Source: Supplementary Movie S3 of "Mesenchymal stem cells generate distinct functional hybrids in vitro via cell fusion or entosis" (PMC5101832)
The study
The authors mix mouse embryonic stem cells (ESCs) with mouse mesenchymal stem cells (MSCs) in culture and study how the two cell types interact and what becomes of cells carrying both labels.

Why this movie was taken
To follow live cells that score positive for both colours. ESCs express H2B-mRFP (red) and MSCs express H2B-eGFP (green); both are histone tags that label chromatin, so each colour reports which parent a nucleus came from. Cells were mixed in suspension for 45 min, co-cultured for about 6 h, sorted by FACS for eGFP+/mRFP+ and plated on gelatin. No drug treatment is stated. Left panel: DIC (transmitted light) with both fluorescence colours overlaid; right panel: fluorescence only. One frame about every 6 min; printed clock (hh:mm) 00:00 to 14:18. Time zero relative to sorting and the scale are not given.

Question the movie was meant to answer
In double-labelled cells, how are the ESC and MSC partners arranged relative to each other, and what happens to them and to their nuclear labels over time?

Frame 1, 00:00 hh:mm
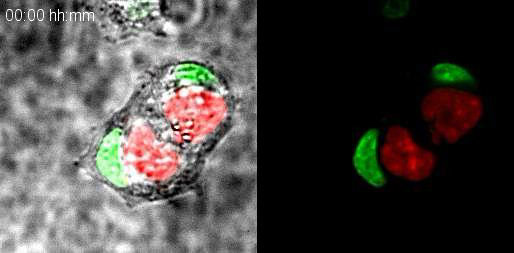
Each nucleus here keeps a record of its parent. H2B-mRFP sits on ESC chromatin and H2B-eGFP on MSC chromatin, so a sorted double-positive unit could be two cells stuck together, a fused cell, or one cell living inside another. The tags can help separate these. In a fused cell, newly made histones from a shared cytoplasm should gradually enter both nuclei, whereas an intact membrane between partners keeps the labels apart until one partner divides, escapes or is degraded.

At the start, two MSC nuclei and two ESC nuclei share one compact, attached cell mass, arranged as two pairs. Each MSC nucleus is squeezed into a crescent at the outer edge, its inner face curving around or flattened against its ESC partner, while the ESC nuclei are bulky and central. In other cell-in-cell systems, an internalised cell pushes the host nucleus aside in just this way, so the MSCs have probably engulfed the ESCs. DIC does not resolve whether this is two adjacent hosts or one binucleate host, and a recent fusion or tight overlap is not excluded.

The labels remain distinct, with no obvious mixing, and neither ESC nucleus is fragmented, although one is lobed. The ESCs therefore show no clear nuclear sign of death yet. Another MSC lies nearby.

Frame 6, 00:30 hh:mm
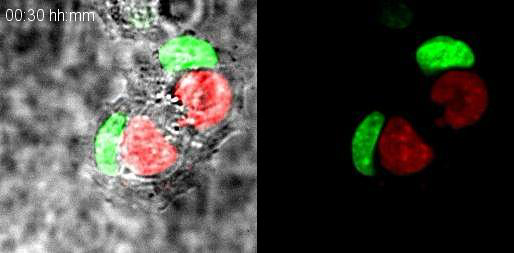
The MSCs appear to be spreading on the gelatin while keeping their ESC partners. The compact outline loosens into thin, uneven margins, and the upper MSC nucleus moves outward, broadening from a thin cap into a thick bean. It brightens steadily over the half hour, probably because the nucleus is flattening or turning into the focal plane, as the neighbouring MSC nucleus shows no matching rise. New histone synthesis is a less likely explanation over so short a time.

Each ESC nucleus stays tucked against the concave face of its MSC nucleus as the pairs shift, which fits engulfment better than loose contact, though tight adhesion could look the same. The lower ESC nucleus relaxes from a kidney shape to a fuller, blunt triangle. The upper one develops a more distinct notch beside refractile granules, possibly vesicles pressing on it. This is deformation, not clear fragmentation. The two histone labels remain unmixed, so there is still no sign of fusion, though half an hour is a weak test.

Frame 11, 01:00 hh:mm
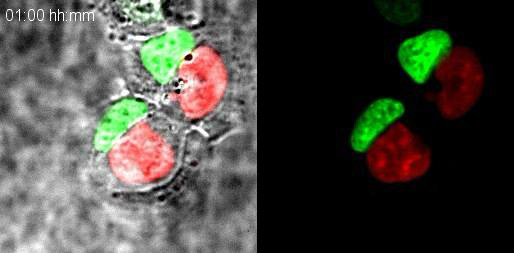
Each MSC is turning its nucleus around its ESC partner without letting go. The lower MSC nucleus swings steadily from the ESC's side toward its upper shoulder, keeping its curved face against it. The upper one slides the opposite way and changes from a bean to a wedge. This probably reflects cytoskeletal rearrangement as the hosts spread, though whole pairs may also be rotating.

A smooth, curved boundary becomes clear in DIC around the lower ESC, inside a thinner outer skirt, and a bright edge separates it from the MSC nucleus. This strengthens the case for an enclosed cell with its own membrane or vacuole. Bright borders now also appear between the pairs, favouring two hosts over one binucleate host.

The upper pair's nuclei briefly overlap at their edges, but the labels stay separate elsewhere, so this looks like stacking rather than histone exchange. The upper ESC nucleus becomes a half-moon around its granules. The lower one lobes and rounds again, with brighter chromatin foci but no fragmentation.

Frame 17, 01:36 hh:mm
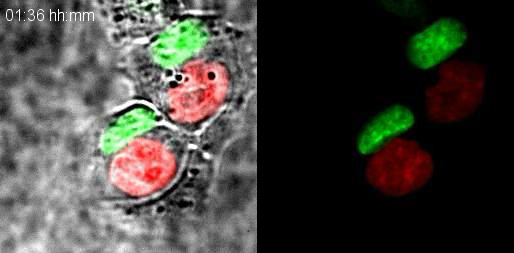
The upper MSC is loosening its nucleus from its ESC partner, while the lower pair stays tightly nested. From about 01:18 the upper MSC nucleus loses its wedge point, rounds into an oval and backs away, leaving a narrow gap by 01:36, and the ESC nucleus fills out from a half-moon with a shallower notch. Both changing together suggests that they had been pressing on each other and that the pressure is easing. The ESC could still be inside the host, since nuclear separation alone does not show escape.

Both nuclei of the upper pair dim together, by nearly a third from 01:12 to 01:36, and the lower pair dims by about half as much. A shared fall in two different histone tags points to the cells moving in the focal plane rather than to histone loss in one nucleus.

A refractile vesicle now lies over the upper ESC nucleus with no clear matching hole in its chromatin, so it is probably above or below it. The lower ESC nucleus rounds up against the still-curved MSC nucleus, within its persistent boundary. A bright border arches over that MSC nucleus and sharpens between the pairs, further supporting two separate hosts. Labels remain unmixed, and neither ESC nucleus is fragmenting.

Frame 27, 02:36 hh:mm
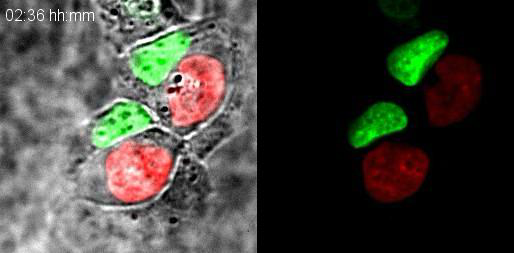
The lower MSC and ESC are drawing their nuclei apart while a membrane-like boundary becomes visible between them. The end of the MSC nucleus still touches the ESC nucleus at 02:00, a gap opens along the whole face from 02:06 to 02:18, and by 02:18 a bright DIC edge runs under the MSC nucleus. With the older outer outline, this edge nearly encircles the ESC nucleus and its pale cytoplasm. That argues against a fused pair and fits an ESC inside a vacuole, although a tightly apposed neighbour could look similar.

The upper pair shows no comparable edge between its nuclei, and one outline appears to surround both, so engulfment and recent fusion both remain possible there. Its earlier loosening does not last: the two nuclei stay apart until about 02:18 and meet again by 02:30, as the MSC nucleus narrows back into a wedge with a hollowed inner face and the ESC nucleus becomes deeply notched. The vesicle over the ESC nucleus moves into that notch, probably helping to indent it. Both upper nuclei brighten together by about a third, so this is again more likely a return towards focus than new histone. Labels stay separate, and neither ESC nucleus fragments.

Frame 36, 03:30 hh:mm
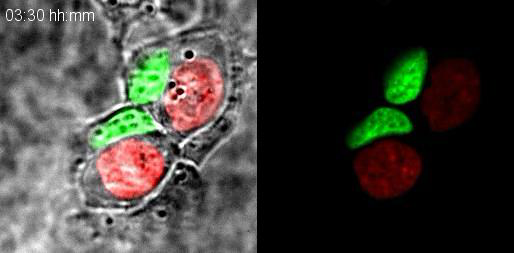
The two hosts now reshape their nuclei differently. The lower MSC nucleus is again moulded over its ESC: from about 03:12 it stretches from a bean into a longer crescent with a pointed end, while the ESC nucleus smooths and rounds beneath it. The earlier separation was therefore not the start of escape. The outer boundary still surrounds this ESC, and its nucleus looks healthy, as expected for an intact, probably enclosed cell.

The upper MSC nucleus first draws out a narrow tip along its ESC nucleus, then, after 03:00, shortens into a leaf shape and slides toward the lower pair. Clear cytoplasm opens behind it, so the host is probably repositioning its nucleus within a spreading body. Its ESC nucleus fills out towards an oval as the vesicles shift, and only a small notch returns beside them, supporting reversible indentation. No membrane is visible between these two nuclei, so fusion stays possible, but the labels remain separate.

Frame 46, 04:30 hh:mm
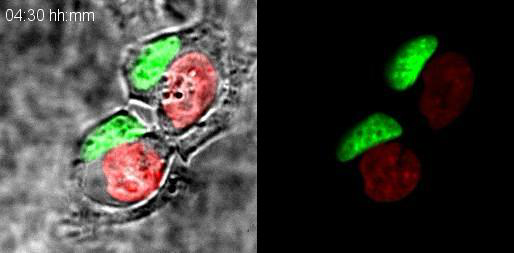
The two hosts are pulling apart, and each keeps its ESC. Their MSC nuclei almost touch from 03:42 to 03:54. The upper one then reverses its earlier slide and moves away, and by 04:30 a clear wedge edged by bright membrane lies between the pairs. Two separate hosts are now much likelier than one binucleate cell, with each probably gaining traction as it spreads.

The lower MSC nucleus bulges into a dome around 04:12, then flattens into a bean still fitted over its ESC, so nuclear moulding outlasts the neighbour's retreat. Beneath it, the ESC nucleus shifts to one side, widening a smooth, pale crescent inside the rounded boundary. This may be the ESC's own cytoplasm or vacuole space; DIC cannot distinguish them.

The upper MSC nucleus lengthens and again hollows toward its ESC nucleus, which tapers at one end while vesicles gather along its indented side. Neither ESC nucleus fragments. The labels remain unmixed, making fusion gradually less likely, though still possible in the upper pair.

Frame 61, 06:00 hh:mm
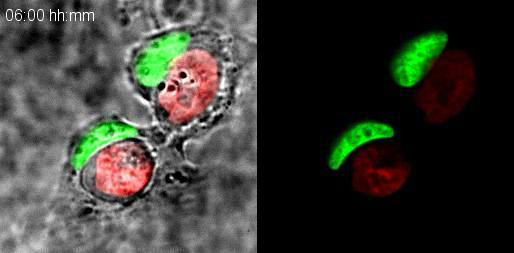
The lower ESC is rounding into a compact body, and its MSC host is wrapping its nucleus around it. A bright edge between the two nuclei sharpens by 05:00–05:12 and persists. By 06:00 a nearly circular boundary encloses the ESC nucleus, granular cytoplasm and pale crescent, leaving the MSC nucleus outside as a long, thinned crescent. This is the strongest evidence so far for a cell inside a cell and against fusion of this pair. The ESC nucleus shrinks in outline by about a quarter and loses a similar share of its H2B-mRFP signal while the upper ESC's signal barely changes, as expected if the rounding guest rises partly out of focus. The host is probably flattening around a stiff, rounded guest, as the heavy outer rim fades.

The ESC nucleus indents beside granular cytoplasm, most deeply at 05:18–05:30, then largely refills by 05:42. Bright chromatin streaks remain, but there is no fragmentation. Rounding could reflect confinement, early stress or approaching division; none is established.

The upper pair changes less: vesicles shift over the ESC nucleus, and the MSC nucleus presses against its edge by about 04:54 and slightly overlaps it from about 05:36. That looks like stacking rather than label exchange, so its arrangement remains unresolved.

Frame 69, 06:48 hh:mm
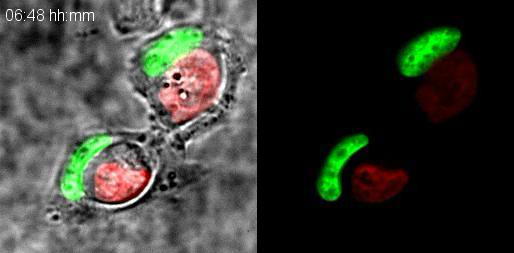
The lower ESC is crowding its nucleus to one side while its boundary stays intact. Granular cytoplasm indents the nucleus deeply through 06:06–06:30; by 06:42 the notch has opened out and the nucleus is a compact half-moon. Because the boundary persists as the nucleus moves away from the MSC nucleus, the ESC body is clearly larger than its nucleus, further supporting a separate, enclosed cell. The granules could be displaced organelles or swelling vesicles, perhaps early stress. The chromatin stays in one piece, so death is not established.

The lower MSC nucleus slides around the guest's rim, still curved, by about 35° over the interval, and its leading end swells into a knob by 06:42, probably where there is more room. The ESC's notch tilts briefly the same way until about 06:36 but has swung back by 06:48, so the host nucleus is probably moving around the guest rather than both rotating as one unit.

In the upper pair, the MSC nucleus shifts modestly outward. A bright edge sharpens along the ESC's far side, inside the granular skirt, hinting at an enclosed cell, but none separates the two nuclei. Labels remain distinct.

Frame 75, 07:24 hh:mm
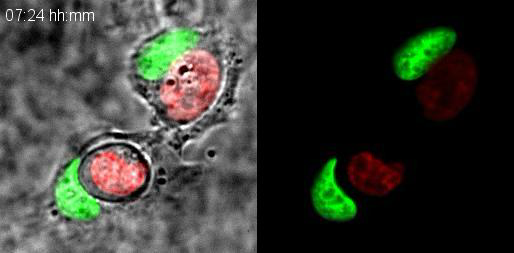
The lower MSC nucleus is slipping out of the tight space beside its guest. Between 06:48 and 07:06 its bulk shifts quickly into the swollen end, swinging roughly 40° further around the guest and leaving a thin tail along the ESC; it then largely holds this comma shape. This supports the earlier idea that the knob marked roomier cytoplasm, and shows how readily the host nucleus yields to the guest.

The ESC nucleus barely turns meanwhile: its notch keeps facing the same way, so the host nucleus travels around a nearly stationary guest. The ESC is now surrounded by a smooth, complete oval with a heavy dark rim, clearest from 07:12. This strongly supports an enclosed, separate cell, possibly rounding further or lying in a widening vacuole, although a focus change could accentuate the rim. Its chromatin becomes lumpier around a dark hollow, probably a nucleolus or indentation. This may be early stress, but the nucleus has not fragmented.

The upper ESC nucleus smooths towards an oval as vesicles shift, so its indentation is again reversible. The labels remain distinct in both pairs.

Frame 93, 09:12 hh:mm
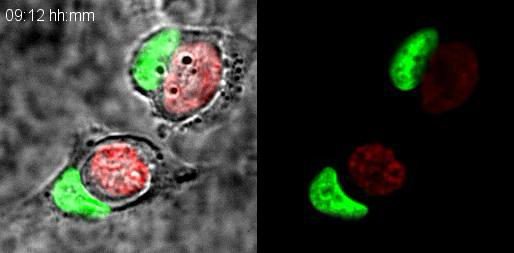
The lower MSC is stretching around its guest, and its nucleus redistributes within itself. From about 07:36 the thin tail beside the ESC refills and becomes the bulky end, while the opposite end, bulky at 07:24, draws out into a tail beneath the ESC by 09:12. The nucleus as a whole does not go back: it slides slightly further around the guest until about 08:24 and returns only a few degrees. Its shape is therefore reversible while its place beside the guest is kept, probably as the body elongates into opposed processes. The rounded boundary loosens into a longer oval with granular cytoplasm at one end, so the earlier heavy rim was not steady shrinkage. The ESC nucleus mostly refills its notch by 08:06–08:18 and rounds up, its chromatin increasingly speckled around a small ring-like hollow. Early condensation or stress is possible, but there is no fragmentation.

The two hosts lose their remaining close contact, leaving a clear gap.

In the upper pair, vesicles move along the nuclear interface, and by 09:12 one overlies the MSC nucleus's edge. This could mean shared cytoplasm, or host cytoplasm passing above an enclosed ESC. The histone labels stay separate, weakening but not excluding fusion.

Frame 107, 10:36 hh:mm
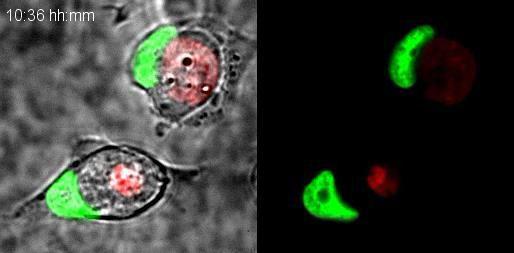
The lower ESC is condensing its chromatin abruptly, either to enter mitosis or because it is dying inside its host. Its H2B-mRFP first resolves into coarser threads and clumps, with the nucleus still large at 09:42. Between 09:54 and 10:06 these gather into a clumpy cluster of about half the area as the nuclear outline disappears and granular cytoplasm fills the vacated space. The cluster then stays about the same size; a denser bar forms along one side from 10:12, beside looser, dimmer chromatin, and its dimmer look at 10:36 is probably tilt or focus.

Threads before collapse, and a cell body that stays large, resemble prophase passing to prometaphase, so the earlier speckling was probably early condensation. The bar could be partly aligned chromosomes, but no complete metaphase plate is clear after about 30 minutes. Pyknosis with swelling granular contents, as in entotic death elsewhere, remains possible. Division or fragmentation would decide.

The host's nucleus stays uncondensed, caps the guest and shares no label, so the partners' nuclear states are independent, further evidence against fusion. In the upper pair, vesicles move back over the ESC nucleus, which rounds up as the MSC nucleus bends into a crescent around it.

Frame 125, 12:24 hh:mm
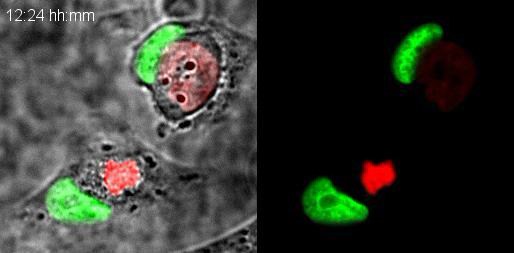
The lower ESC is probably dying inside its MSC, and its body collapses suddenly. The heavy oval boundary is complete at 10:42, but at 10:48 most of it is gone, leaving an arc at one end that fades by about 11:12 and granular cytoplasm around the chromatin. The ESC has probably collapsed or lysed, perhaps with vacuole breakdown, so late cytoplasmic mixing cannot be excluded. In the same step total H2B-mRFP rises by nearly half without the clump shrinking, so the chromatin has probably settled into focus as the body flattens; compaction alone would not raise the total.

The condensed chromatin has now persisted for more than two hours as one ragged clump. Its outline shifts quickly while it condenses, then drifts only slowly into a star shape after the collapse, with no clear metaphase plate or anaphase. Ordinary mitosis is now unlikely, although mitotic arrest followed by death remains possible.

The MSC survives. Its nucleus broadens by about a quarter within 25 minutes of the collapse, from a crescent to a nucleolated bean, as if freed from pressure. In tumour-cell entosis, too, the outer cell flattens again while debris is still visible (PMC5624876). Dark vesicles scatter around the remains, possibly lysosomes, but digestion is not shown. No H2B-mRFP appears in the host nucleus.

The upper ESC nucleus stays in one piece; a hollow beside its vesicles deepens around 11:36 and largely closes by 12:24.

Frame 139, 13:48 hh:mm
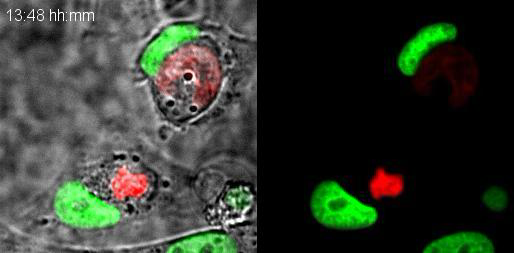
The dead or dying lower ESC is staying inside its host as a dense remnant. Its chromatin is still one ragged clump more than three hours after condensing, with only slow smoothing and no alignment or separation, which further favours death over mitosis. Clearance, if under way, is slow: the clump shrinks by about a tenth and its total H2B-mRFP falls by about a sixth, only a little more than in the intact upper ESC, so bleaching may explain most of it. In tumour-cell entosis the condensed remnant can persist for more than a day (PMC5624876). The MSC nucleus stays broad and nucleolated, its inner face straightening, with no visible mRFP uptake.

The upper ESC is now being deformed. Its nucleus begins to notch around 12:54 and is a deep horseshoe by 13:48, with vesicles and granular cytoplasm filling the hollow, while the MSC nucleus lengthens into a curved band over it. A smooth, rounded boundary sharpens around this ESC and appears to pass beneath the MSC nucleus, making enclosure likelier than fusion. The lower ESC showed similar notching before it died, but upper notches have reversed before, so this does not establish death.

A nearby MSC moves in, followed by a granular, rounded body with dim H2B-eGFP, possibly a dying MSC.

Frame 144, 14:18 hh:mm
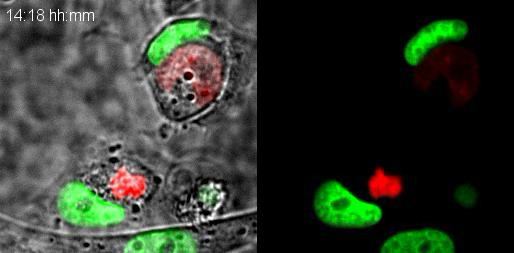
The two ESCs end in different states, each still next to its MSC nucleus. The lower ESC remains a condensed, star-shaped chromatin remnant in granular cytoplasm, with no separation or obvious loss of H2B-mRFP, so death still explains it better than mitosis and any digestion is too slow to see here. Dark vesicles shift around it while its MSC nucleus stays broad and nucleolated.

The upper ESC keeps its deeply notched nucleus, and the hollow narrows towards a wedge as vesicles rearrange. The chromatin has not condensed, so it is probably alive but deformed. Its MSC nucleus slides around the ESC's rim, still curved, which fits enclosure, although fusion is not formally excluded.

Neither MSC nucleus gains measurable mRFP in 14 hours, strong evidence against early fusion with free histone exchange. In one of this study's two-nucleus fused cells, by contrast, both nuclei carry both tags and the mRFP share of the MSC nucleus rises about threefold within four hours.

The granular, dim H2B-eGFP body drifts towards the lower pair beside pale, bleb-like spheres. It brightens until 14:00 and then dims by about half, so movement through focus is likelier than steady loss; it may be a dying MSC, and uptake is not seen.

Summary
MSCs and ESCs marked with different histone tags formed two pairs, each with an MSC nucleus bent around a bulkier ESC nucleus (00:00). As the MSCs spread, membrane-like edges appeared between and around the partners (lower pair from 02:18), and the two pairs drew apart (04:00 to about 09:12), indicating two separate hosts. The MSC nuclei repeatedly thinned, slid and refilled around their ESCs, as expected if a stiff guest and a shifting cytoskeleton share a confined space. The lower ESC became enclosed by a nearly circular boundary (06:00). Its chromatin collapsed between about 09:42 and 10:06, most of its boundary was lost in one step between 10:42 and 10:48, and the clump never clearly aligned or separated through 14:18. Death is therefore likelier than completed mitosis, though mitotic arrest before death remains possible. Its MSC survived, and its nucleus broadened by about a quarter within 25 minutes of the collapse, as if relieved of pressure. The upper ESC nucleus stayed uncondensed but became deeply notched from 12:54. Neither MSC nucleus gained measurable H2B-mRFP.

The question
The movie answers partly. In the lower pair, the ESC is very probably inside the MSC: a bounded cell body lies beside a crescent-shaped MSC nucleus at 06:00, and it fills the stretched host at 10:36. The upper pair probably has the same arrangement, most clearly at 13:48–14:18, but without optical sections fusion or tight overlap is not formally excluded. The nuclear labels stay separate from 00:00 to 14:18, whereas in one of the study's fused two-nucleus cells both nuclei carry both tags and the mRFP share of the MSC nucleus rises about threefold in four hours; this argues strongly against early fusion with free histone exchange. The lower ESC probably dies while its mRFP persists in condensed chromatin; the upper ESC's nucleus is still intact at the end. H2B-mRFP fades in both ESCs, each to about half its 00:48 total by 09:36, so bleaching and focus are sufficient and no selective loss is shown. Engulfment itself, escape and complete digestion are not seen.

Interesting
First, the host's nucleus springs back when the guest collapses. From 10:42 to 10:48 the guest's outline largely vanishes, and the MSC nucleus starts to widen in the same step. The timing is well supported; that guest pressure had been bending the nucleus is likely but not tested. In tumour-cell entosis the outer cell also flattens again over the debris (PMC5624876). Puncturing the guest with a laser, while tracking lamin and actomyosin in the host, would test it.

Second, the lower ESC's chromatin condenses about 40 minutes before its boundary disappears, leaving a compact remnant rather than scattered fragments. Its threads, then a dense bar, look like prophase and prometaphase, so this could be failed mitosis followed by death, or entotic-type death. The order is well supported, the mechanism uncertain. LC3, lysosome, caspase and spindle reporters, with matching inhibitors, would help.

Third, vesicles gather in the upper ESC's nuclear notches, which deepen and refill together with vesicle shifts. Vesicles may indent the nucleus, or simply fill hollows made by cytoskeletal force. The association is moderately sure, the cause unknown. Membrane labels for each partner would show whose vesicles they are; blocking actomyosin or vacuole swelling would separate the causes.

